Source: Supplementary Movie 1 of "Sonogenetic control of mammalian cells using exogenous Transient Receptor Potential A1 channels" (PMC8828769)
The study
The authors put candidate channel proteins into cultured human embryonic kidney (HEK) cells, apply short 7 MHz ultrasound pulses, and use calcium imaging to test whether any channel changes how the cells behave. One candidate is human TRPA1 (hsTRPA1), a calcium-permeable cation channel.

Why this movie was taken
It is an example recording of the hsTRPA1 condition; a separate movie shows control cells. The HEK line stably expresses the calcium sensor GCaMP6f (brighter when calcium rises) and was transiently transfected with hsTRPA1 plus the red reporter dTomato. Not every cell need be transfected, and dTomato is not shown here. Single panel, false colour: blue is low GCaMP6f signal, red is high. Epifluorescence, 40x water-dipping objective, transducer below the coverslip. One 100 ms, 2.5 MPa pulse is given at t = 20 s; a label reads "Pre-ultrasound" at the start and "Post-ultrasound" at the end. The clock, read as min:s, runs from 00:00 to 01:10 over 237 frames (about 0.3 s apart if evenly spaced). Scale bar 20 µm.

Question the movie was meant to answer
Does the calcium signal in these cells change around the ultrasound pulse, and if so in which cells, when and for how long?

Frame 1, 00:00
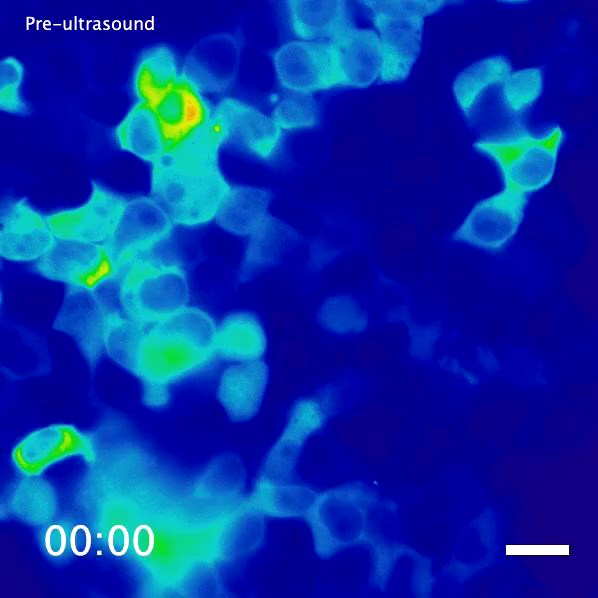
These are HEK cells, growing in clusters, that hold cytosolic calcium near 100 nM against millimolar calcium outside, using pumps at the plasma membrane and the endoplasmic reticulum. Some should also carry human TRPA1, a tetrameric cation channel; if it opens, calcium runs down that gradient into the cytosol, perhaps with added release from stores. GCaMP6f reports this because calcium-bound calmodulin in the sensor changes shape and raises its fluorescence. The experiment asks whether one 100 ms ultrasound pulse opens that path, directly or through membrane or cytoskeletal strain.

The cells are labelled as pre-ultrasound and are not yet stimulated. Most give low to moderate GCaMP6f signal, and in many the cytoplasm forms a brighter ring around a dimmer nucleus, as expected for a sensor largely kept out of the nucleus. A few places are already much brighter: a cell in the upper-left cluster, a small patch at one corner of a left-cluster cell, and a crescent-shaped cell near the lower-left edge. They may have raised resting calcium, possibly from leaky TRPA1, but more sensor or a thicker cell body would look the same, and the diffuse glow beside the crescent-shaped cell is probably piled-up cells out of focus. A single frame cannot separate these, nor show which cells carry TRPA1, so each cell's own baseline is the reference.

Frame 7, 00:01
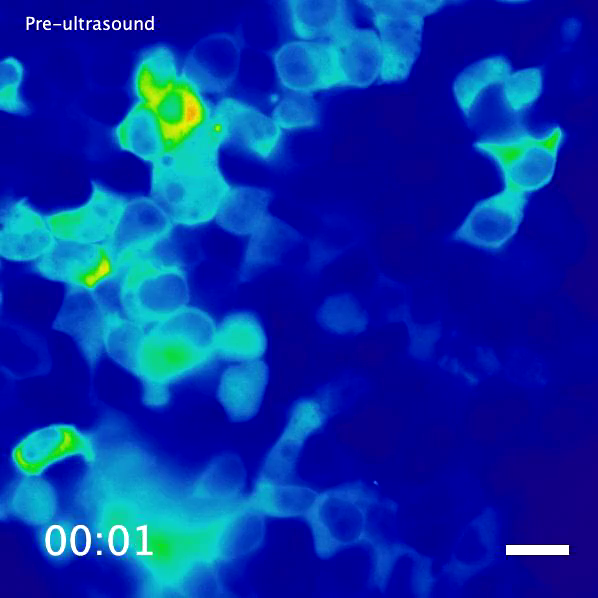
Most cells stay at rest over these two seconds, with calcium entry and leak from stores balanced by pumping, but not quite all. Beside the upper-right cluster, a small bulb gains nearly half its GCaMP6f signal, step by step, while a dim spot about 15 µm away does not change. It may be the swollen end of a thin process or a separate small cell. A left-cluster cell, the one with the bright corner patch, also creeps up by about a tenth. Focus drift would not pick out single structures, so calcium is probably rising slowly there before any pulse, through a TRPA1 leak or spontaneous store release. The rises are small and the baseline short, so this is tentative.

The bright cells in the upper-left cluster and near the lower-left edge hold much the same level and ring-like pattern, so they are not caught partway through a brief transient. That favours a standing cause, either steadily raised calcium or simply more sensor or a thicker cell body. GCaMP6f responds within a fraction of a second, so a sizeable spike in any in-focus cell should have shown. Two seconds cannot show how common slow spontaneous activity is.

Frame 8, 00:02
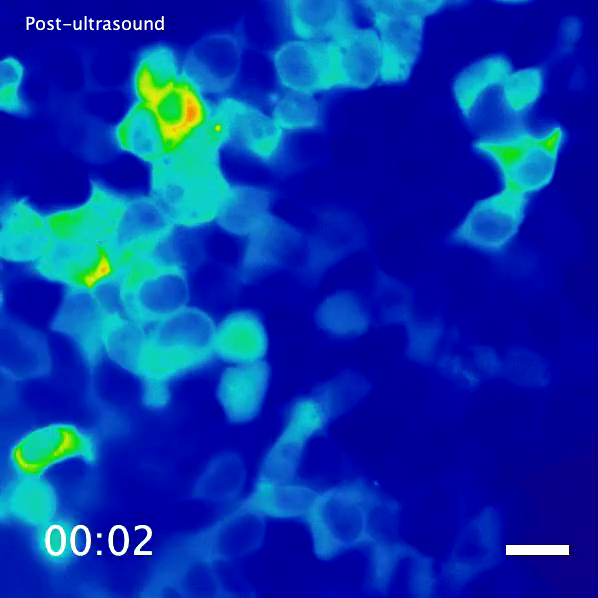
The cells have probably just received the pulse, but the brightening in this frame is mostly optical, not a calcium rise. The label now reads post-ultrasound at 00:02, not the stated 20 s; the control recording changes label at the same clock time, so the mismatch lies in how the movies were timed. A mechanical jolt fits what happens: the diffuse glow beside the crescent-shaped cell vanishes, and so does a haze over the nucleus of the central cluster's lower cell. Loosely attached, out-of-focus material was probably swept off by radiation force or streaming, so its loss is not a calcium fall.

GCaMP6f signal rises by roughly a fifth across much of the field, cell-free gaps included, and more around the crescent-shaped cell, where nuclear edges also blur. Calcium entry would follow cell outlines and leave gaps dark, so a change of focus or light, plus glow from the displaced material, explains most of this. In the control recording, too, a brief, mild brightening follows the label change. One place stands out slightly: the thin strand between the bulb and the upper-right cell brightens more in proportion than its surroundings. If calcium is entering there, that signal should keep climbing as the general lift fades.

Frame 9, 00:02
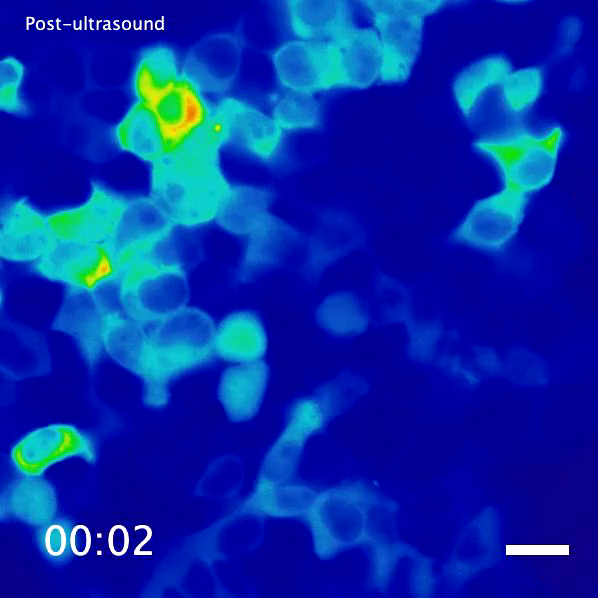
The cells show no growing calcium response, and the last frame's brightening is confirmed as mostly optical. The nucleus of the crescent-shaped cell, the rounded cell below it and the dim cells around them lose signal together, while nuclear outlines sharpen and the haze between cells clears. Pumps in HEK cells usually take seconds to clear a calcium load, and a real fall would not darken cell-free gaps or restore sharp edges. More likely, the pulse briefly shifted focus and the displaced, out-of-focus clump spread its glow over this corner before leaving.

Elsewhere a milder lift of about a seventh persists in cells and gaps alike, so it cannot be read as calcium. The rounded cell beside the central cluster is no exception: it falls back to within about 5% of its starting level, less than the lift around it. The strand leading to the upper-right cell holds its faint signal without climbing. The brightest cells keep their baseline pattern. If TRPA1 has opened, the calcium load has not yet risen enough to be clear in any cell body.

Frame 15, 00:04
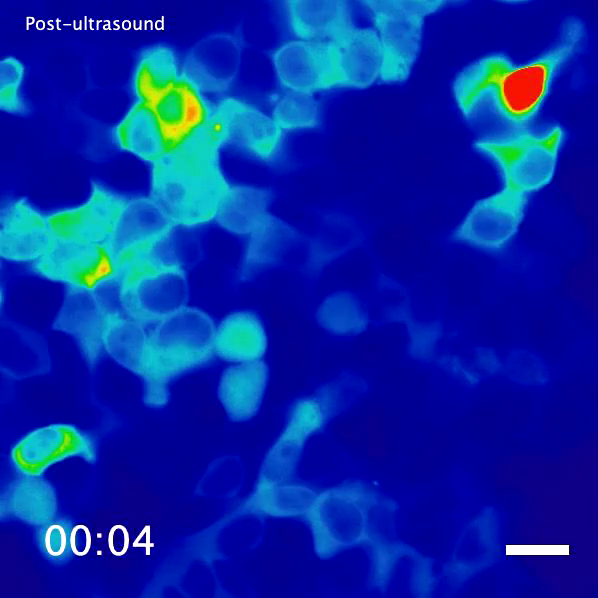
One cell in the upper-right cluster now fires a large calcium response, the first clear one in the movie, and it begins out in its thin process. GCaMP6f signal climbs in the outer process, next to the bulb, by about 0.6 s after the label change, travels inward at about 15 µm per second, then sweeps the whole cell body, nuclear region included, to the top of the display scale by 00:04. The true peak is hidden. A lamp or focus change would not run along one process, so a regenerative wave, probably store release set off by entry or release near the bulb, explains this best.

The body thus lags the label by over a second, but the process by much less. Direct gating can be faster still: in other work ultrasound opens TRAAK channels within a millisecond (PMC8017979), while in neurons calcium builds up after about 200 ms (PMC8789820). TRPA1 current building to a release threshold fits. However, the bulb was already brightening before the label, so a spontaneous event, perhaps hastened by the pulse, cannot be excluded; nor can a local membrane tear.

The adjoining cell brightens along its facing side, through its own calcium rise or scattered glow. Other cells stay at baseline.

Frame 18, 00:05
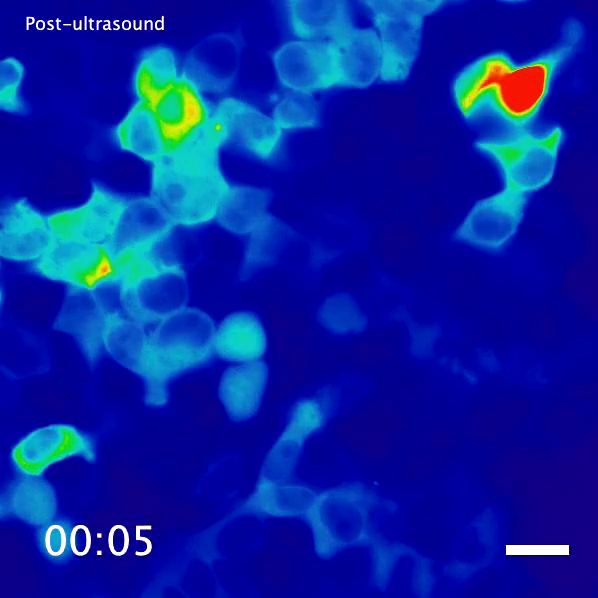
The first responder stays loaded with calcium while the cell pressed against it develops a rise of its own. GCaMP6f signal in the neighbour, which began to lift about 0.3 s after the first cell body, climbs steadily over about a second along a curved cytoplasmic band, strongest near the contact and reaching its far end, while the rest of that cell changes less. Scattered glow, left open in the last note, now explains this poorly, because the equally close dim area below the pair barely brightens.

This graded rise is slower than the first cell's sweep. Calcium or IP3 may be passing through gap junctions, since HEK293 cells have endogenous Cx43 and Cx45 (PMC11346430), or ATP released by the first cell may be driving store release; the neighbour could also have its own TRPA1 opening late. The first cell remains off scale, so a continued rise or early fall would be hidden.

All across the field, cell-free gaps included, signal drops by about a tenth in a single step between 00:04 and 00:05, ending the lift that began with the label change. A step shared with empty gaps is optical, not coordinated calcium clearance, and too sudden for bleaching. Against it, the bright corner patch of the left-cluster cell rises slightly, so calcium may be climbing there.

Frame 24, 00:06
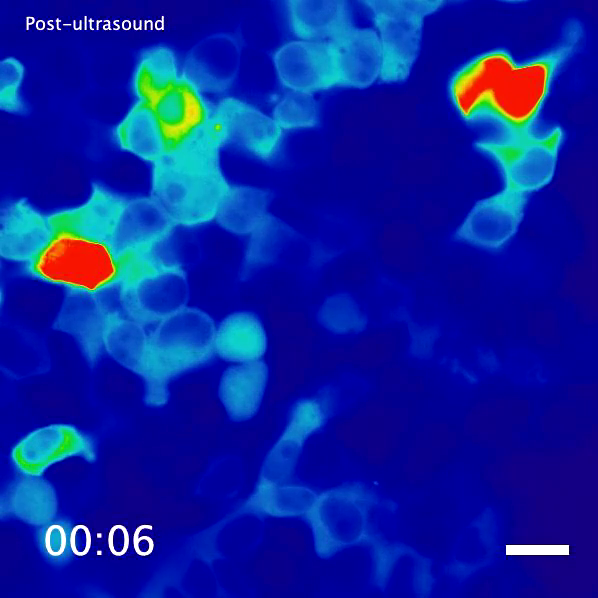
A second, independent cell, in the left cluster, now fires a full calcium response. The rise starts at the small corner patch that has been bright since the first frame, where GCaMP6f signal builds for about half a second, then a front crosses the roughly 20 µm cell in about another second, until nearly all of it is off scale. The front moves at about 15 µm per second, close to the speed of the wave in the first responder's process. Buffered calcium diffusing that far would slow and blunt, so the advancing front suggests regenerative store release through IP3 or ryanodine receptors. The corner may be a thick, sensor-rich or calcium-leaky region; TRPA1 entry there could be the trigger, but so could a local membrane tear.

This cell lies about 150 µm from the first responder and the cells between stay quiet, so a relayed signal is unlikely. Its abutting neighbours barely change, so here calcium has not spread between cells.

In the upper-right pair, the neighbour's cytoplasmic band climbs to the display ceiling, confirming its own strong calcium rise. The first responder shows no recovery yet. Responses remain sparse and staggered by seconds, consistent with cell-specific thresholds.

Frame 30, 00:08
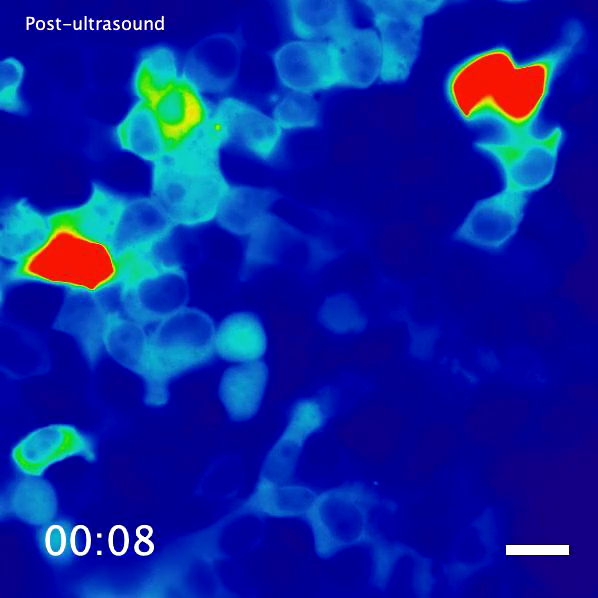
The responding cells stay loaded with calcium, and their rises now fill the remaining parts of each cell. In the left-cluster cell, GCaMP6f signal goes off scale throughout the body within about 0.3 s, then the saturated zone creeps over the next second into its tapered upper and outer corners. These margins are probably thin, so they may cross the display limit late because they hold less sensor, not because calcium arrives late. In the upper-right pair, the neighbour's flank saturates too, so its rise is no longer confined to a band.

The first responder has been off scale for about four seconds. GCaMP6f releases calcium in under a second, so calcium is still high there, through continued entry, perhaps via TRPA1, or release outpacing the pumps.

Faint signal also grows in very dim cells beside the central cluster and at the lower edge. These may be weak late responses in cells with little sensor, but out-of-focus glow is possible. Most other cells, including the crescent-shaped one, stay at baseline.

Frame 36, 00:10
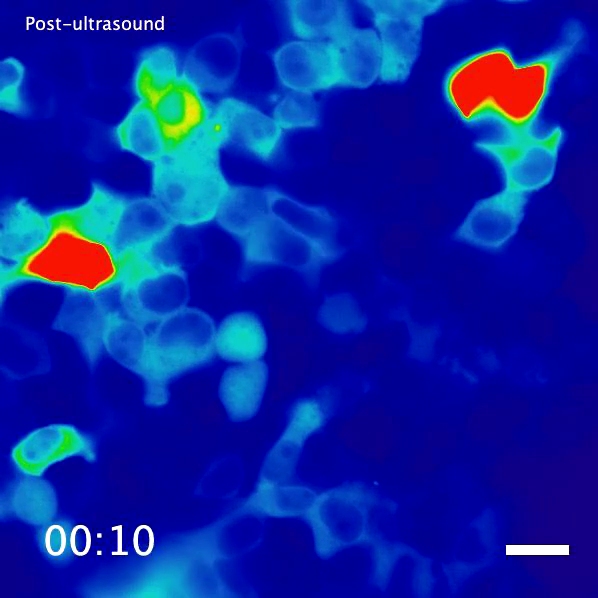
A calcium response is now developing in two weakly labelled cells beside the central cluster. Their GCaMP6f signal climbs steadily over nearly 2 s, first on the side facing the cluster and then along the far margins, so that cytoplasm stands out around two elongated dark nuclei. The sharp outlines and steady nearby cells argue against the out-of-focus glow allowed in the last note. This is slower than the earlier sweeps, as expected if entry, perhaps through a few TRPA1 channels, only slightly outpaces the pumps. Calcium or IP3 passing from one cell to the next would look similar. Dim signal may mean little sensor, so it does not imply a small calcium rise. A very dim cell at the upper-left edge is also just becoming visible.

At the lower edge, the diffuse patch brightens too, but it slides roughly 10 µm along the edge and merges with a second patch as it does so. Loosened, out-of-focus material settling back fits that movement better than calcium rising in fixed cells, though a response out of focus cannot be ruled out. The off-scale bodies of the responding cells show no recovery; the saturated zone of the upper-right pair widens slightly, mainly on the neighbour's side, while the base of the first responder's process has stopped rising. Most other cells stay at baseline, so recruitment remains sparse.

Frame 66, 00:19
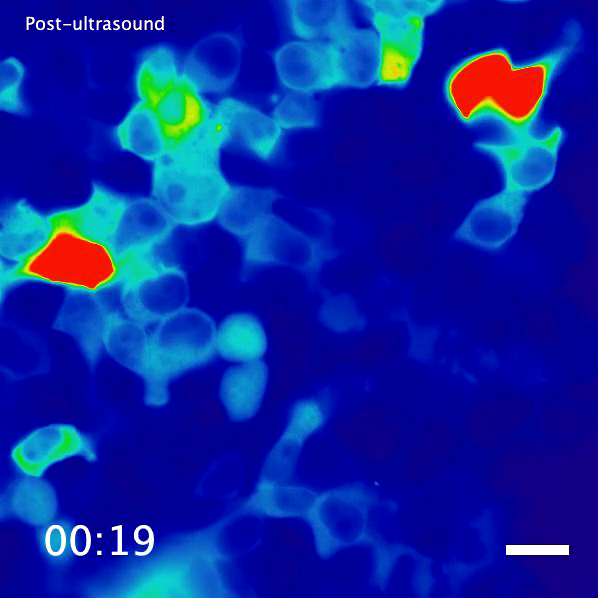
A very dim cell at the upper-left edge completes a whole calcium transient, the first full recovery in the movie. Its GCaMP6f signal, and that of a small knob attached to it, rises from about 00:10, peaks near 00:13 and is back at baseline by 00:19. The two weakly labelled cells beside the central cluster peak near 00:12 to 00:14 and are fading too, the farther margins nearly to baseline, the side nearest the cluster only about halfway. Neighbours hold steady, so this is not bleaching or focus. Entry or release has probably subsided, letting the plasma membrane and ER pumps catch up.

The off-scale cell bodies show no such fall. After about 15 s in the first responder, calcium is probably still entering, through TRPA1 that stays open or an unsealed membrane, or clearance is failing.

Meanwhile a new cell at the end of the upper cluster begins responding near 00:15. Its signal ramps up over four seconds, strongest at its free end, with no fast front, suggesting slow entry not yet boosted by strong store release. A strip of cytoplasm above it, probably a neighbour, had already crept up by about a third since 00:08. The cell lies about 13 µm from the upper-right pair, but ATP would normally diffuse that far within a second, so a simple relay fits this delay poorly.

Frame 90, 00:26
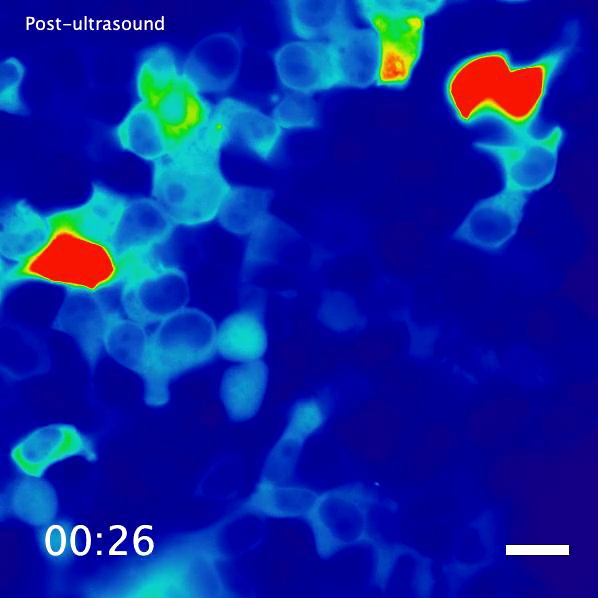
The responding cells now diverge: one pauses at a raised calcium level, others finish clearing, and a new cell joins more than 20 s after the label change. In the upper-cluster cell, GCaMP6f signal climbs until about 00:23 and then holds just below the display ceiling. This level can be read, and suggests that calcium influx, perhaps through TRPA1, is for now balanced by the pumps rather than fed by a single store release.

The weakly labelled cells beside the central cluster keep fading, and the farther margins merge with background by about 00:24, completing a transient of about 15 s.

Between 00:25 and 00:26, a previously dark cell touching the steady rounded cell lights up, along with a thin process. So late an onset argues against direct gating; delayed signalling from neighbours or spontaneous store release is more plausible.

The saturated zones of the upper-right pair and the left-cluster cell both shrink by only 2 to 3%, which bleaching could explain. The first responder's process tells more, because it is within range: its base has lost about a quarter of its peak signal and its bulb is fading too, faster than steady cells bleach. Calcium may be recovering there, although thinning of the process would also dim it.

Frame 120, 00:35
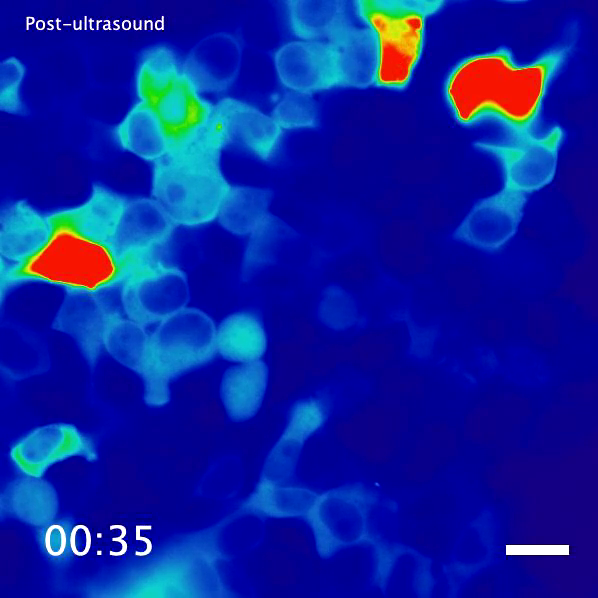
The upper-cluster cell resumes loading calcium, so the last note's level was only a pause. GCaMP6f signal changes little until about 00:27, then climbs steadily. Its free end goes off scale by about 00:32, and the rest of the body follows more slowly, with the upper corners brightest. Influx has again outpaced the pumps. In other work, low calcium potentiates TRPA1 through calmodulin while high calcium inactivates it (PMC5362816), which could give such a late second phase; store-operated entry or failing extrusion would also fit. The strip above this cell starts to climb a little as well.

The late-onset cell touching the steady rounded cell instead completes a brief transient: it and its thin process fade from about 00:28 and are nearly lost by 00:35. Such quick clearance points to a short release or entry event, with working pumps.

The upper-right pair stays off scale but changes shape: the neighbour's shoulder draws back from a dimmer knob at its margin and the notch between the two cells shallows. Cortical contraction with blebbing in calcium-loaded cells could do this, so the outline cannot be read as calcium alone. The left-cluster cell also stays loaded, and most other cells remain at baseline.

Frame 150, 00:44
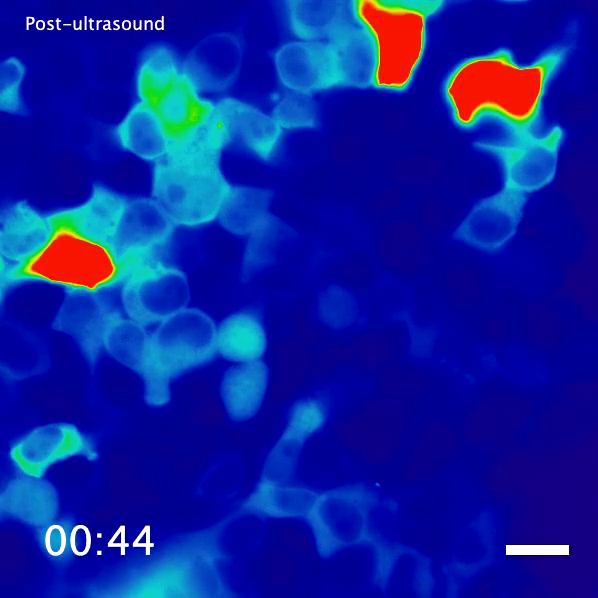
The upper-cluster cell completes its second phase of calcium loading. GCaMP6f signal, already off scale at the free end, fills the rest of the body by about 00:40 and its wedge-shaped upper corner by about 00:43. This has taken nearly 30 s from onset and never produced a fast front, so sustained influx exceeding extrusion, perhaps through TRPA1, fits better than one burst of store release. The strip above it climbs markedly over the same seconds, so either the load is reaching a neighbour or that neighbour is loading on its own; the cells on its other side barely change.

The upper-right pair and the left-cluster cell remain off scale, the first responder now for about 40 s. Open TRPA1, unsealed membrane or failed pumping all remain possible.

Faint signal builds along the outer side of the rounded cell below the crescent-shaped one, from about 00:38, rising by about a third while the rounded cell itself does not change. This is probably a thin, hidden cell behind it beginning to load calcium slowly, though a bleb or movement could look similar. The late-onset cell beside the steady rounded cell also glimmers again from about 00:41, at roughly a third of its first peak, perhaps a weak repeat release. Most other cells stay at baseline.

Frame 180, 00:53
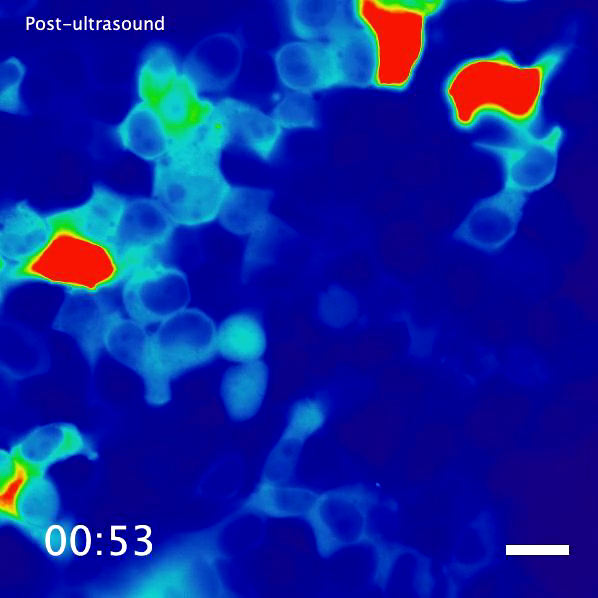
A previously inconspicuous cell wedged between the rounded lower-left cell and the field edge now mounts a strong calcium response, nearly 50 s after the label change. Its GCaMP6f signal had been creeping up since about 00:38, speeds up from about 00:50, climbs steeply by 00:52 and goes off scale in its core by 00:53, while its thin margins light up toward the crescent-shaped cell and beneath the rounded one. About 12 s of slow rise followed by acceleration suggests entry reaching a threshold for store release; TRPA1 could contribute, but direct gating by the pulse cannot by itself explain the delay. The true origin may lie outside the field. The crescent-shaped cell's nucleus does not change and the rounded cell gains only about 15%, which scattered glow could give, so calcium is not obviously passing into them.

The strip above the upper-cluster cell continues to load. The earlier loaded cell bodies remain off scale, but the first responder's bulb is by now back near its starting level while the middle of its process stays bright, so calcium has probably cleared at the far end first.

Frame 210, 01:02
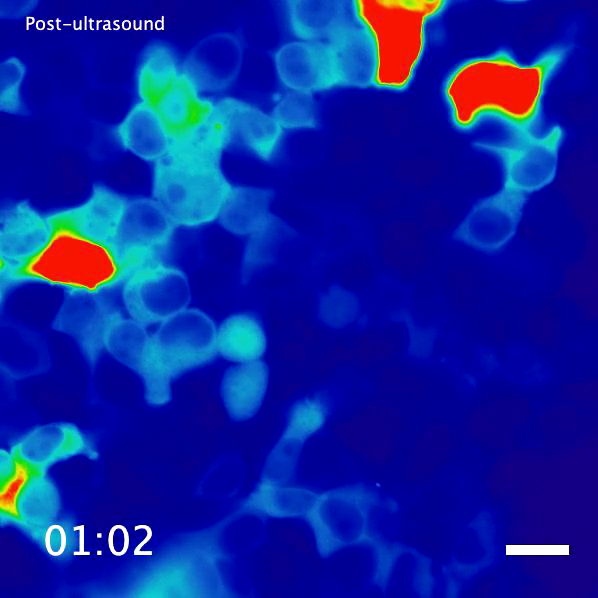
The newest responder, wedged at the lower-left field edge, passes its calcium peak and starts a slow decline. Its off-scale core lengthens until about 00:55 to 00:56, then narrows, and by 01:02 about a third of it has dropped back within the display range. Extrusion and store reuptake are probably now slightly outpacing entry or release. The slope is much gentler than the steep rise, and bleaching could contribute a little. The crescent-shaped and rounded cells touching it show no rise of their own, so they give no sign of receiving its load.

A previously dark cell in the upper-left corner joins in, its rim of cytoplasm emerging around 00:50 and about doubling in signal by 01:02. A small spot beside the upper-cluster cell climbs over the same seconds. Both are dim, which may only mean little sensor, and both rises are slow and front-free. So recruitment is still going on a minute after the label change, far too late for direct gating.

The strip above the upper-cluster cell keeps loading, its GCaMP6f signal climbing gradually toward the display ceiling. Slow influx, perhaps through TRPA1, fits this ramp. The upper-right pair and left-cluster cell bodies remain off scale, the first responder for nearly a minute, so their calcium handling is still overwhelmed. Most other cells remain unchanged.

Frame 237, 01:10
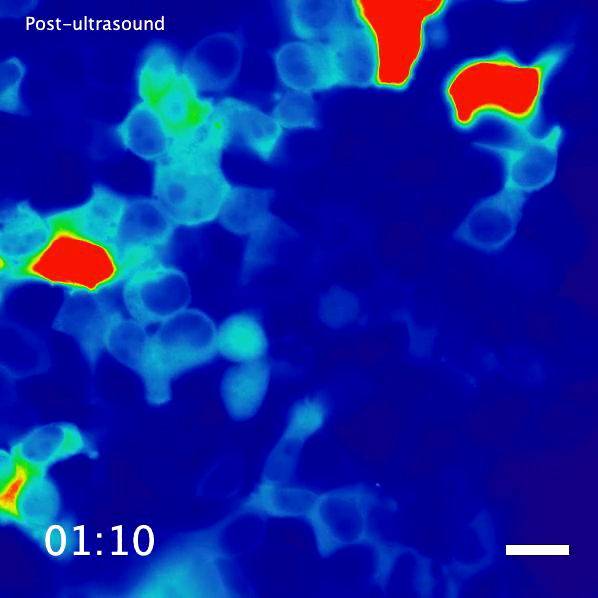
The strip above the upper-cluster cell completes its slow calcium load, its GCaMP6f signal going off scale almost everywhere by 01:10. Still with no fast front, this fits sustained influx outpacing extrusion, perhaps through TRPA1, though whether it is a separate cell remains open. The newest lower-left responder keeps declining gently as its core shrinks almost to nothing, and the dim cell in the upper-left corner passes its peak near 01:06 and begins to fall, so pumps are gaining in both.

In the last two seconds, faint signal appears at the flank where the steady rounded cell meets the cell below it. It lies about 20 µm from where the late-onset cell fired, so it is more likely a new cell or process than a second release by the same one; the recording ends too soon to follow it.

The bodies of the upper-right pair and left-cluster cell never visibly recover, the first responder's staying off scale for over a minute. Overall, a minority of cells respond, with staggered onsets and outcomes from brief transients to lasting overload. In the control recording of cells without the channel, no cell shows such a rise, which supports a role for TRPA1. Without dTomato or an unstimulated TRPA1 recording, single responses still cannot be assigned to the channel or to the pulse.

